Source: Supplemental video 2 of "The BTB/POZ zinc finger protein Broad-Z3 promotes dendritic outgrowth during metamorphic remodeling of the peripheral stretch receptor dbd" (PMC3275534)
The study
The authors use live imaging in intact Drosophila pupae to follow one identified sensory neuron, the dorsal bipolar dendrite neuron (dbd, a body-wall stretch receptor), as it replaces its larval dendrites with adult ones during metamorphosis. They also test how expressing isoforms of the transcription factor Broad affects this.

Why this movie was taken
It is part of the description of normal development; no Broad isoform is expressed. C161-GAL4 drives the membrane marker mCD8::GFP (white) in a subset of multidendritic sensory neurons, including dbd and its neighbour ddaE. Muscles and epidermis are not labelled. One panel shows two control dbd neurons, in abdominal segments A2 and A3. Two-photon z-stacks, shown as projections, were taken every 30 min from 33.5 to 66 h after puparium formation (APF). The animal was re-centred under the microscope at 46 h APF, so a shift there is not biological. The paper's figures have dorsal up and anterior left; presumably the same here. No clock or scale bar is visible in the frames supplied.

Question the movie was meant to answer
How do the dbd cell body and its processes change over this period, and when and where are branches and filopodia added or lost?

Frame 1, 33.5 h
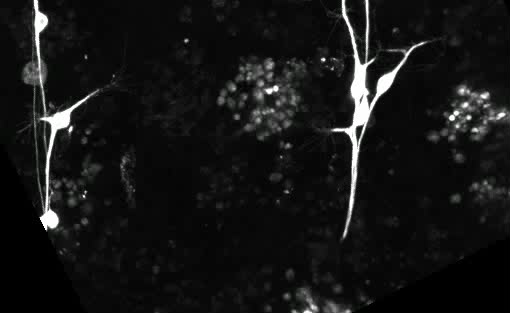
The dbd neuron is a proprioceptor: in the larva its two opposed dendrites run along the body axis and sense stretch of the body wall, while its axon carries the signal ventrally to the CNS. From other work, metamorphosis, driven by ecdysone, makes such surviving neurons prune their larval dendrites and build adult ones while keeping soma and axon. This recording follows that rebuilding without any Broad manipulation.

At 33.5 h the neurons seem to be in early outgrowth, with pruning apparently over, though the movie starts too late to show it. The A2 cell that is probably dbd has a thick dendrite directed posteriorly and dorsally, fraying into fine filopodia at its tip, and only a short, spiky anterior stub; its axon descends as a smooth cable to a well-separated ventral soma, probably ddaE. In A3, three somata still crowd around a shared nerve. The one sending a process posteriorly fits dbd, and the most ventral one, with a short, stout anterior process and faint filopodia, fits ddaE; the study's other control recording shows cells of these shapes passing each other on the nerve. The dorsal A3 cell may be ddaC, which C161 also labels and which can lie against dbd (PMC2762467).

Because mCD8 marks membrane, the filopodia are real protrusions, probably exploring unlabelled tissue for a path or attachment. The granular clusters between segments are probably autofluorescent fat body cells rather than neurons.

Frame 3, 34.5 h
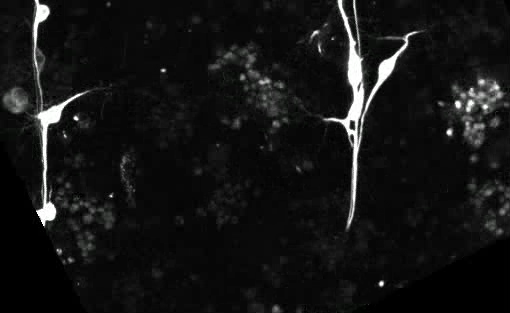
The neurons are remodelling the ends of existing processes rather than adding major branches. In A2, the posterior dendrite of the presumed dbd keeps its thick shaft, but its frayed tip narrows into a smoother, curved taper with fewer filopodia. Its overall reach hardly changes, so short-lived protrusions are probably being withdrawn while one path is kept. The anterior stub stays short and spiky.

In A3, the anterior process persists and now carries a long, faint filopodium far ahead of its stout tip. Its base spreads, and gaps open between it and the axon bundle; fine strands may be separating, or slight tissue movement may have exposed existing spaces. The posteriorly directed neuron keeps its forked end, though the fork bends more sharply. The A3 dorsal and posterior somata shift dorsally by about one soma width, at least twice as far as the A2 somata. Tissue movement probably contributes, but migration cannot be excluded: in this study's other control recording, dbd and ddaE migrate in opposite directions along the nerve at this age.

The granular clusters rearrange at every time point, fitting the earlier fat body reading: in other work, these cells are loose in the hemolymph by this stage.

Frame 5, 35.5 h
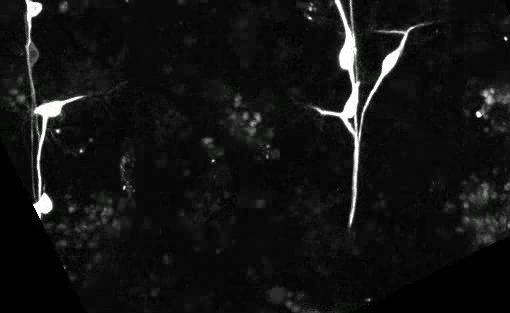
The neurons are extending existing dendrites along the body axis while reorganising around their somata. In A3, the anterior process grows a little longer and becomes stout over more of its length, in the direction where a long filopodium reached earlier, which fits a filopodium being consolidated into shaft. The posterior neuron lengthens both arms of its fork, anterior and posterior, so growth is not confined to one tip.

In A2, the presumed dbd soma stretches along the body axis and its axon separates from the neighbouring nerve. Its anterior spikes are largely gone, fine filopodia show beneath the soma, and beyond the bright posterior shaft is a faint spray. Tension along the dendrite could elongate the cell, though tissue rotation could also contribute.

The small gaps beneath the lower A3 soma merge into one by 35.5 h, so the strand between them was probably withdrawn or fused. The dorsal soma moves away from this cell by more than the shared tissue drift: its distance from the base of the anterior process grows by roughly a third. The somata are therefore sliding apart along the nerve, probably by migration, and this begins before the anterior cell has any ventral arm that could pull it.

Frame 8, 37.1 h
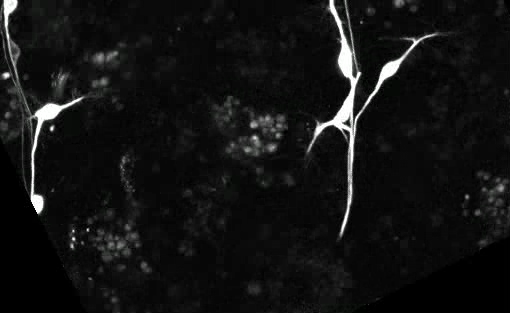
The A3 neuron with the anterior process redirects its dendrite by swapping one branch for another. A fine filopodium grows ventrally from the shaft at 36.0 h and thickens into the second arm of a fork by 36.5 h. By 37.1 h this ventral arm is the main one, while the original anterior tip has withdrawn to a spiky stub. Cytoskeleton and membrane were probably shifted into the favoured arm, perhaps because it found better adhesion. So the anterior growth I read as consolidation was provisional. The same cell's dorsal end pushes out a short posterior spur that flares, then blunts.

The presumed A2 dbd keeps its posterior shaft but briefly fans filopodia anteriorly at 36.5 h; most are gone by 37.1 h, along with those beneath its soma, so this probing left no new branch.

The posterior A3 neuron keeps both fork arms. A thin strand again stands apart beneath its neighbour's soma, so the strand I thought lost may only have been overlapped.

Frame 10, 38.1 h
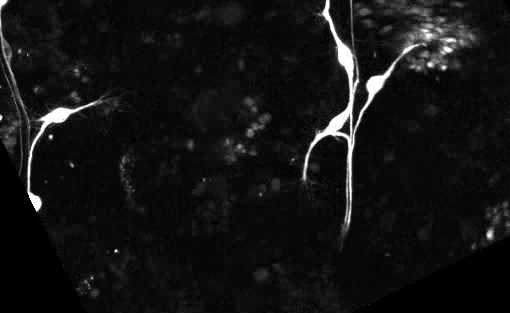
The neurons are pruning side options while extending the paths they keep. In A3, the anterior cell's favoured ventral arm lengthens and thickens into a smooth, curved shaft with filopodia spraying from its tip, while the abandoned anterior stub shrinks to a few spikes. This supports the branch-swap reading: the new arm is probably being stabilised by microtubules while its tip keeps exploring. The cell's soma also slides ventrally along the nerve while the dorsal soma stays put, so this is the cell's own displacement, probably migration, rather than shared drift.

The posterior A3 neuron now loses its anterior fork arm, which is faint at 37.6 h and no longer visible at 38.1 h, leaving one curved dendrite. The earlier fork was therefore also provisional. Its tip overlaps a bright granular cluster, probably fat body, so finer filopodia there could be hidden. Its soma shifts toward the axon bundle, perhaps drawn by uneven tension or tissue movement.

The presumed A2 dbd extends its posterior dendrite modestly and, unlike at 37.1 h, fans many filopodia from that tip, some curving ventrally at 37.6 h. Its soma also moves posteriorly, bending the proximal axon, so part of the tip's advance is displacement of the whole cell.

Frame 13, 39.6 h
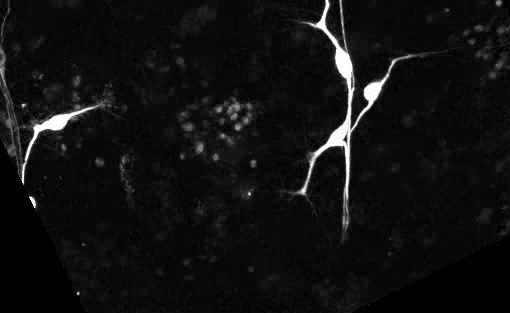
The A3 neurons now grow at different sites. The posterior cell extends its dendrite into a long, thin process that bends sharply to run posteriorly along the body axis; the granular cluster moves off by 39.1 h, partly exposing the tip. Its soma, drawn out at 38.6 h, rounds up, the kink in its proximal axon straightens, and the axon meets the bundle closer to its neighbour's soma, so tension has probably shifted, or the axons are zippering together. A faint anterior filament appears at the bend at 38.6 h and is gone by 39.6 h, so the fork arm I called lost left a site that still probed.

The dorsal A3 cell lengthens a short spur on its dorsal dendrite steadily into an anterior branch bearing filopodia. The anterior cell's ventral arm, by contrast, barely advances: its tip splays into anterior and ventral filopodia, and its old stub sprouts fine ones again, probably sampling new directions.

The presumed A2 dbd turns over filopodia at its tip and around its soma without extending its shaft.

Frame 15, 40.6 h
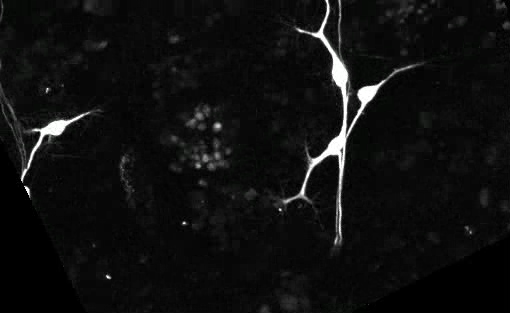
The neurons are now turning exploratory filopodia into branches. In A3, the anterior cell's splayed tip commits: its anterior filopodium thickens by 40.1 h and is a stout arm with a frayed end by 40.6 h, while the ventral filopodia stay thin. Its old stub raises a dorsal spike that lasts through both time points, so the stub I described as abandoned remains a growth site. The dorsal cell's anterior branch also thickens, probably as microtubules and membrane enter it.

The posterior A3 cell extends little. Its dendrite's sharp bend opens into a shallow curve and its soma draws out toward it, as if tension were pulling the process straight; tissue movement could contribute.

The presumed A2 dbd sends out anterior spikes at 40.1 h, leaving one short, thick process by 40.6 h, a possible start to its second dendrite. Its posterior tip withdraws slightly, and its axon now leaves closer to the soma and runs straighter.

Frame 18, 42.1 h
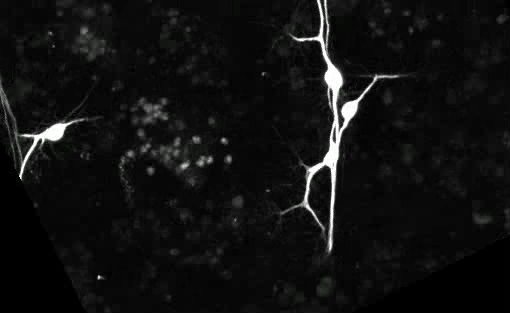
The A3 neurons are adding opposed arms along the body axis and drawing closer to their nerve. The anterior cell's ventral filopodia, which I treated as mere probes, consolidate into a tapering arm by 41.6 h that reaches back toward the axon bundle by 42.1 h, while its anterior arm persists but thins. Its old stub's spike becomes a long, fine anterior-dorsal filopodium.

The posterior cell's soma moves ventrally and toward the bundle, its proximal axon shortening, as the dendrite stretches into a sharp bend. A faint anterior filament opposes the posterior arm there, so the earlier probing site is active again. The dorsal cell's soma sprouts a ventral filopodium by 41.1 h that later lies along its axon. Its dorsal dendrite also straightens, so tension or tissue movement probably shifts the cells together.

The presumed A2 dbd extends its anterior process, strengthening the second-dendrite reading, while its posterior tip splits into fine dorsal and posterior filaments.

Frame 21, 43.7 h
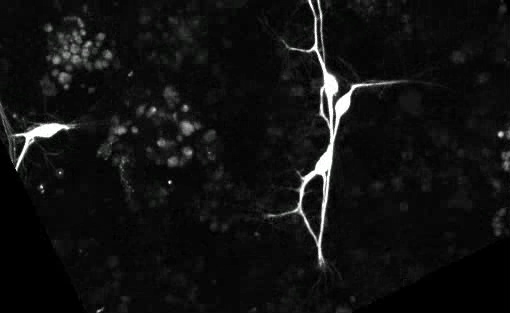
The neurons are strengthening selected arms and trimming others. In A3, the posterior cell lengthens the dendrite arm running posteriorly along the body axis, which carries a fine filopodium ahead. Meanwhile the segment between soma and bend shortens sharply, bringing the bend close to the cell body. Tension along the arm, or dendrite material being taken up into the soma, could do this; the soma is not simply drifting with its neighbours.

The anterior cell's ventral arm now meets the axon bundle, and by 43.7 h filopodia fan ventrally beyond that meeting point, so contact (or overlap in projection) has not ended exploration. Its anterior arm extends modestly, while the stub's long filopodium is withdrawn by 42.6 h, leaving a short spike. The dorsal cell's ventral filopodium thickens into a kinked strand beside its axon, so it was more than a brief probe.

The presumed A2 dbd elongates its soma along the body axis, loses its dorsal posterior filament and adds ventral filopodia, favouring its axial dendrites.

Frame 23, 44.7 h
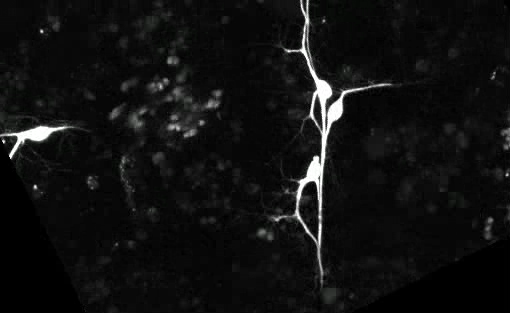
The A3 anterior cell is concentrating growth ventrally while its soma loosens from the nerve. The filopodia fanning beyond its meeting point with the axon bundle collapse into a short, blunt pair at 44.2 h, then give way to one long, thin taper by 44.7 h. One protrusion was probably consolidated, although a deeper stretch of nerve coming into the stack would look similar. Its own axon now merges with the bundle nearer the soma, suggesting zippering, while the soma's dorsal end rounds into a blunt knob apart from the nerve. The anterior arm shortens, and the old stub puts out a fine filopodium curving dorsally.

The dorsal cell also trades sites: its anterior branch shortens while the kink in the strand beside its axon sprouts a forked filopodium, so that strand can itself initiate branches. The posterior cell's arm holds nearly steady.

The presumed A2 dbd lengthens its posterior dendrite relative to its soma, beyond the shared anterior drift, and keeps many ventral filopodia.

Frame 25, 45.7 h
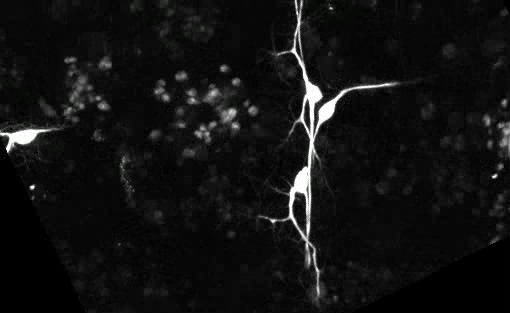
The neurons are sending dendrites past their nerve. In A3, the anterior cell's ventral arm crosses the axon bundle: its tip divides just beyond the contact by 45.2 h, and by 45.7 h it continues as a long, kinked process on the posterior side, separate from the nerve's frayed-looking end, which probably leaves the imaged depth. So the long ventral taper I read earlier, possibly as deeper nerve, now looks more like this arm's own growth. Its anterior arm also becomes stouter, and the soma's dorsal knob rounds back into the cell.

The dorsal cell's kinked strand thickens its ventral branch. Where the strand meets the nerve, a forked pair of filopodia becomes clear on the far side, probably a second crossing, though overlap with the posterior cell's axon leaves their origin uncertain.

The posterior cell's arm thickens and lengthens relative to its soma, which separates from the nerve as the axon between them becomes visible. The presumed A2 dbd drifts anteriorly without clear growth.

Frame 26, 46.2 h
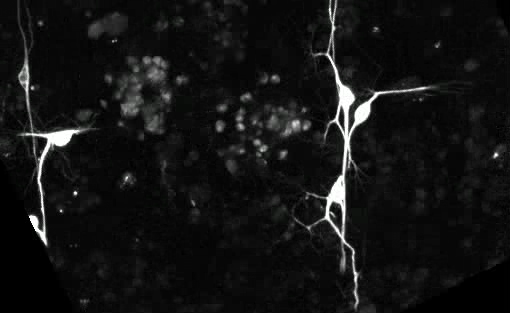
The A3 anterior cell restores a dendrite at its old stub: the filopodium beside its soma thickens into a short anterior branch with a small side spur, so this site can still recruit enough material to make a shaft. Its longer anterior arm turns dorsally at a node bearing fine ventral filopodia, while its ventral arm persists past the nerve.

The dorsal cell's probable crossing firms up too, as the far-side filopodia gain a stouter base and several forks, while its kinked strand's anterior-side branch curves ventrally. The posterior cell splays its arm's tip into several parallel filopodia and again sprouts anterior ones at the bend near its soma. That layout resembles the A2 cell's and supports its identity as the A3 dbd, with its second dendrite barely begun.

Re-centring explains the whole-field shift and brings more of A2 into view, including the presumed dbd's two opposed axial dendrites, a more ventral soma on its axon, and a faint dorsal neuron; these are not newly grown.

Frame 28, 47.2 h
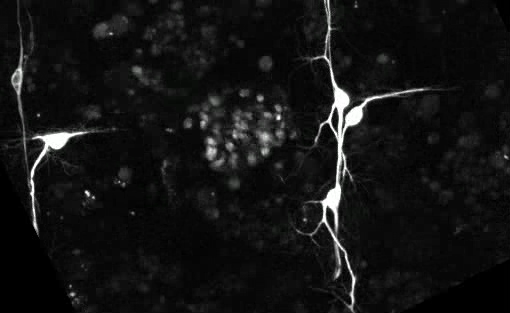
The two presumed dbd cells are turning exploratory tips into single axial shafts. In A3, the splay of parallel filopodia collapses stepwise into one fine taper by 47.2 h, with little net advance relative to the soma, which rounds up as it shifts toward the nerve. In A2, the posterior tip likewise gathers its filopodia into a longer taper, while its thick anterior process shortens but keeps faint filaments ahead. Filopodia were probably bundled or withdrawn around a favoured path.

The dorsal A3 cell instead invests in its anterior-side branch, which is nearly static until 46.7 h, then lengthens with fine anterior and ventral filopodia. The far-side branch also stands clearer of the nerve, supporting a real crossing.

The anterior cell's restored branch loses its spur and thins, so that recovery was only partial. Its longer arm smooths into a curve with faint filopodia, perhaps following an unlabelled surface, and filopodia newly fan anteriorly near its ventral arm's visible end.

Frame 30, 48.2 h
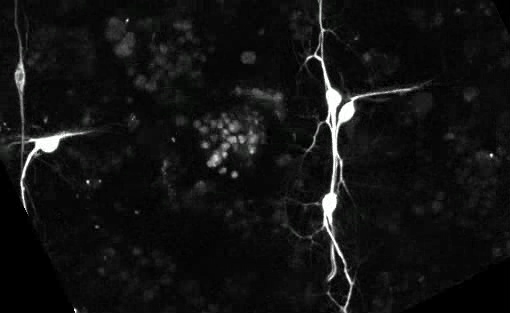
The neurons are shifting material between arms while the presumed dbd cells rebalance along the body axis. In A2, this cell strengthens its anterior process, which tapers across the neighbouring nerve by 48.2 h, so the shortening I noted was temporary. Its two dendrites now form nearly one line with the soma hanging beneath, fitting a bipolar stretch receptor. The A3 dbd's posterior arm instead retracts modestly into a frayed tip, and its second dendrite remains unestablished.

The A3 anterior cell thins its longer anterior arm and stretches the restored branch into a finer thread, while its ventral filopodia are reduced to one firmer, kinked branch; membrane probably moves toward this ventral site. Its soma rounds and shifts ventrally relative to its neighbours, and the arm's base closes against the axon, through zippering or rotation.

The dorsal cell lengthens its far-side fork, loses anterior filaments, and sends a thin posterior filopodium from its dorsal dendrite, where only a tiny spur stood before.

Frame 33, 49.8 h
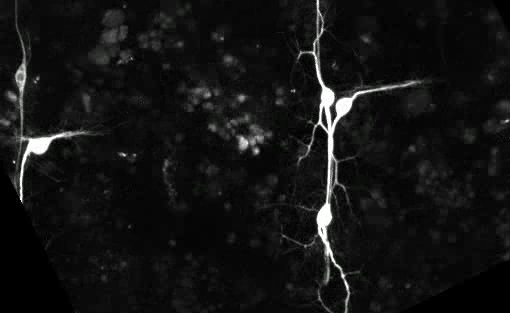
The A3 dorsal cell is adding side branches at the elbows of its existing ones. On the far side of the nerve, it raises a posterior spur at 48.7 h that persists and lengthens to 49.8 h, while the ventral tine below it extends, so the far-side fork is now a small arbor. Its anterior-side branch gains filopodia and a spur at a lasting kink. The thin posterior filopodium I noted dorsally was not just a probe: it leaves a firmer branch running dorsally beside the main dendrite.

The anterior cell's soma slides ventrally away from the dorsal somata, widening the gap by about 15% in 1.5 h. This continues its movement along the nerve and fits ddaE migration, though its ventral arm, which adds a posterior spur by 49.2 h, could also pull. Its restored branch regrows as a long, faint thread.

The A3 dbd extends little; its soma rises to lie more nearly level with the dorsal soma, exposing more of its axon, and it still lacks a second dendrite. The A2 dbd soma shifts anteriorly toward the nerve, so less of its anterior process shows beyond it; this is not clear retraction. Its posterior tip does not follow, so the posterior shaft lengthens relative to the soma. The dbd cells thus stay simple while their neighbour branches, as expected for a stretch receptor.

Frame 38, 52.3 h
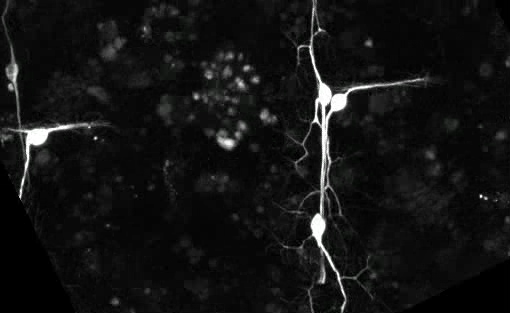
The A3 dorsal cell is expanding its arbor back across the nerve. Between 50.3 and 50.8 h a curved branch appears from its far-side fork and passes to the nerve's anterior side above the ventral soma. It lasts to 52.3 h, so it is more than a filopodium, though it overlaps filaments near that soma and its full extent is uncertain. Its posterior side spur thins meanwhile, and its anterior-side branch sharpens its kink and extends a filament there.

The A3 anterior cell's soma slides ventrally until about 50.8 h and then nearly stops relative to the dorsal soma, so its migration is probably ending. Its ventral arm's posterior spur lengthens and forks by 50.8-51.3 h, becoming a real side branch.

Both presumed dbds extend their posterior dendrites relative to their somata, A2's more clearly. The A2 cell also strengthens its anterior dendrite beyond the nerve. Most of its ventral filopodia disappear, but a fan of fine dorsal filaments and a frayed tip remain, so probing has not ended. Its two dendrites now lie in nearly one straight line, probably under axial tension, as suits a stretch receptor. In A3, faint anterior filaments near dbd's bend are not yet a second dendrite.

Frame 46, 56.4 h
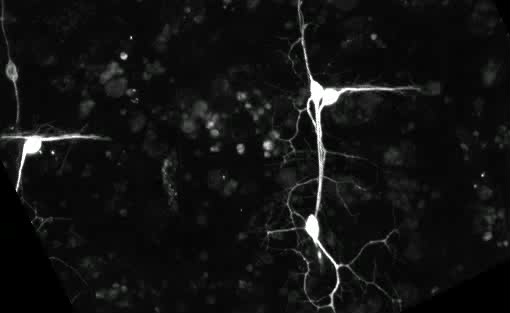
The two presumed dbd cells are settling into straight axial dendrites while their neighbours enlarge their arbors. In A2 and A3, the posterior dendrite levels along the body axis, and its frayed tip loses most filopodia with little net extension. Axial tension and attachment probably hold it straight, though no attachment site is labelled. The A3 dbd soma moves against the dorsal soma by 55.8 h, which could hide a short anterior dendrite; none is visible.

The dorsal cell extends the thinning posterior spur, from 54.3 h, into a long thin branch, so it was not being lost. Its recrossing branch, uncertain before, now curves down to the ventral soma. The strands beside the nerve close together, suggesting zippering.

The A3 anterior cell lengthens its ventral arm's posterior fork steadily. Its restored anterior thread, curved until 54.8 h, is straight by 56.4 h, as if pulled taut. The ventral branch point draws nearer the soma, and a recurving anterior branch comes into view, partly through tissue shift.

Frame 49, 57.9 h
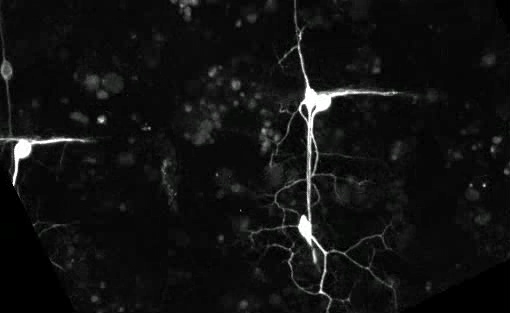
The multiply branched A3 neurons are still choosing among fine branches, while the presumed dbd cells hold their simple form. Both dbd posterior dendrites stay straight and nearly constant in length relative to their somata, and A2's last dorsal filaments disappear by 57.4 h. The A3 dbd still shows no second dendrite, though its neighbour's soma could hide one.

The A3 anterior cell extends its anterior thread and forks its tip, turning a taut process back into a growing one. Its ventral branch point again draws toward the soma. Because the spacing between the dorsal and ventral somata also shrinks, tissue contraction or tilt may contribute.

The dorsal cell trims the anterior twig at its anterior-side kink but keeps a hooked spur nearer the soma. Its far-side ventral tine shortens and curls. A strand now bows away from the nerve, so my earlier zippering was reversible or only overlap. A curved branch appearing below it may likewise be newly exposed rather than newly grown.

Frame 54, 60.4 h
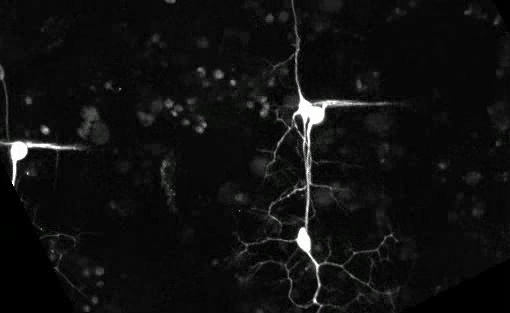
The presumed dbd cells stay simple while their neighbours refine arbors whose main branches now hardly move. Both dbd posterior dendrites keep their straight course and nearly the same visible reach, but the outer part of A3's dims to a finer taper; thinning or a change in depth could explain this. A2's retains a fine ventral filament throughout, so side probing has not entirely stopped. The A3 dbd soma sinks slightly beneath its dendrite, whose base now stands clearer above it and runs toward the dorsal soma. At 58.4 h, and again at 60.4 h, a faint line continues anterior to the dorsal soma at that level. It may be a thin second dendrite passing behind the neighbour, but it is not visible at every time point.

The A3 anterior cell adds fine twigs around lasting shafts: its anterior thread's fork lengthens, the recurving branch grows more ragged, and a short dorsal spike is visible near its posterior branch point by 60.4 h. The spacing between dorsal and ventral somata holds, so the earlier shortening has paused.

The dorsal cell regains an anterior twig at its kink by 58.4 h, while its far-side branch shortens. The strand bowed from the nerve bends sharply at 58.9 h, then lies close again by 60.4 h, so its contact is probably labile, although rotation could contribute.

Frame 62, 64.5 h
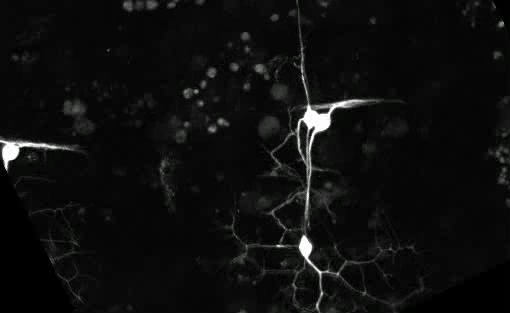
The A3 dbd now looks more like a bipolar stretch receptor. A thin process extends just anterior to the dorsal soma, in line with the straight posterior dendrite, while the dbd soma hangs below on a short neck. A short segment is already visible at 61.9 h and it is clearest from 64.0 h, so the intermittent line seen earlier is probably the second dendrite; rotation may have exposed it rather than new growth. Neither dbd's posterior dendrite changes length clearly, though A3's tips dorsally by about 5 degrees, a sign that the tissue or cell is tilting.

The neighbours keep enlarging their fine arbors. The A3 anterior cell turns one tine of its anterior thread dorsally and lengthens it, mostly by 64.0 h, while its posterior fork spreads ventrally. The dorsal cell's kinked branch gains anterior twigs, and its recrossing branch reaches the anterior cell's thread by 64.0–64.5 h. Projection cannot distinguish contact from crossing at different depths. The strand beside the nerve bows out again from about 62 h and stays open, supporting a labile attachment. In A2, more posterior branches appear despite the dbd soma's anterior drift, suggesting real outgrowth there too.

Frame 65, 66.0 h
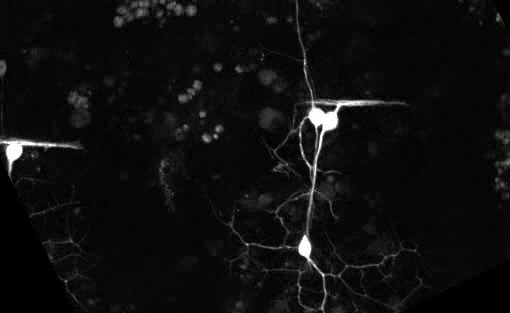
The A3 dbd ends the recording with the layout of a bipolar stretch receptor. Between 65.0 and 65.5 h its posterior dendrite levels, and the thin anterior process now joins it in one continuous line above the dorsal soma, with the dbd soma hanging on a short neck as in A2. This strengthens the second-dendrite reading. The levelling undoes a slight tilt of about 8 degrees at little change in length, so it more probably reflects tissue tilt than growth or steadily rising tension; tilt could also have exposed the join. A2's fine ventral filament is not visible from 65.5 h, but it also faded around 63.0–63.5 h and came back, so its loss may not be final. Both dbd cells are nearly smooth.

The neighbours still trade fine twigs around stable shafts. The A3 dorsal cell loses its curled dorsal anterior twig by 65.5 h and shows a thin, straighter one at 66.0 h, while its kinked branch sheds ventral filaments. The anterior cell's dorsal tine now forks anteriorly. So dbd's shape settles while its neighbours' arbors keep exploring.

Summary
The dbd stretch receptor rebuilds into a simple axial cell by repeatedly making, testing and withdrawing protrusions. Larval pruning is apparently already over at 33.5 h. The presumed dbds then have one thick posterior dendrite each and short-lived filopodia. In A3, dbd loses an anterior fork arm by 38.1 h and turns its remaining dendrite along the body axis by 39.6 h; mostly between 42 and 44 h the bend moves close to the soma. In A2, an anterior process appears from 40.1 h and lines up with the posterior one by 48.2–52.3 h. The posterior dendrites go on lengthening to about 52–54 h. After 56 h both are straight, nearly smooth and extend no further, with the somata hanging beneath; A3's thin anterior process is glimpsed from 58.4 h and clear from 64.0 h. Meanwhile the A3 ventral neuron, probably ddaE, moves away down the nerve until about 51 h. It and the dorsal neuron, possibly ddaC, swap branches early and then build arbors around stable shafts, still trading twigs at 66 h. Tension, attachment and cytoskeletal stabilisation may drive the straightening, but none is labelled.

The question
The movie answers it partly. The posterior dendrite answers it most clearly: 33.5, 39.6, 45.7, 52.3 and 66.0 h show it turn axial, straighten and lose filopodia. Its growth is not all early: A2's bright shaft is no longer at 48 h than at 33.5 h, then lengthens by about half by 52.3 h. Filopodia are added and lost at the tips, at the A3 bend and around the A2 soma. A2's ventral ones thin out by 52.3 h, but frayed tips last to about 54 h and A2's dorsal filaments to 57 h; one ventral filament comes and goes until 65 h. The soma is stretched, rounds up and settles beneath the dendrite. The anterior dendrite is less clear: its growth is followed in A2 (40.1–52.3 h), but A2 is partly cropped, and A3's may only have been exposed by tilt. Pruning is not shown. The identity of dbd is inferred from shape and position, which match the study's other control recording.

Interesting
First, the A3 ventral and dorsal somata part about fivefold between 33.5 and 51 h, then hold their distance, while dbd comes to lie against the dorsal one. This fits the migration of ddaE and dbd in opposite directions reported for the other control recording. The gap already grows before the ventral arm appears at 36 h, so that arm cannot start it, though it may pull later. I am confident of the timing, less of the mechanism; laser-cutting the arm and labelling epidermis would separate pulling, crawling and tissue movement.

Second, the A3 dbd bend moves to the soma as its dendrite straightens (42–52 h), suggesting an attached dendrite under tension. I am fairly sure of the geometry, less of tension, since the same dendrite tilts and levels again by about 8 degrees between 62 and 66 h. Severing it and measuring recoil, with integrin and attachment sites labelled, would test it.

Third, abandoned sites in the A3 anterior (ventral) cell regrow: its stub, reduced to spikes at 38.1 h, makes a branch by 46.2 h that becomes a lasting forked arm. Such sites may retain growth machinery. I am fairly sure of the regrowth in this one cell; imaging microtubule plus ends and actin in more animals would test the mechanism.

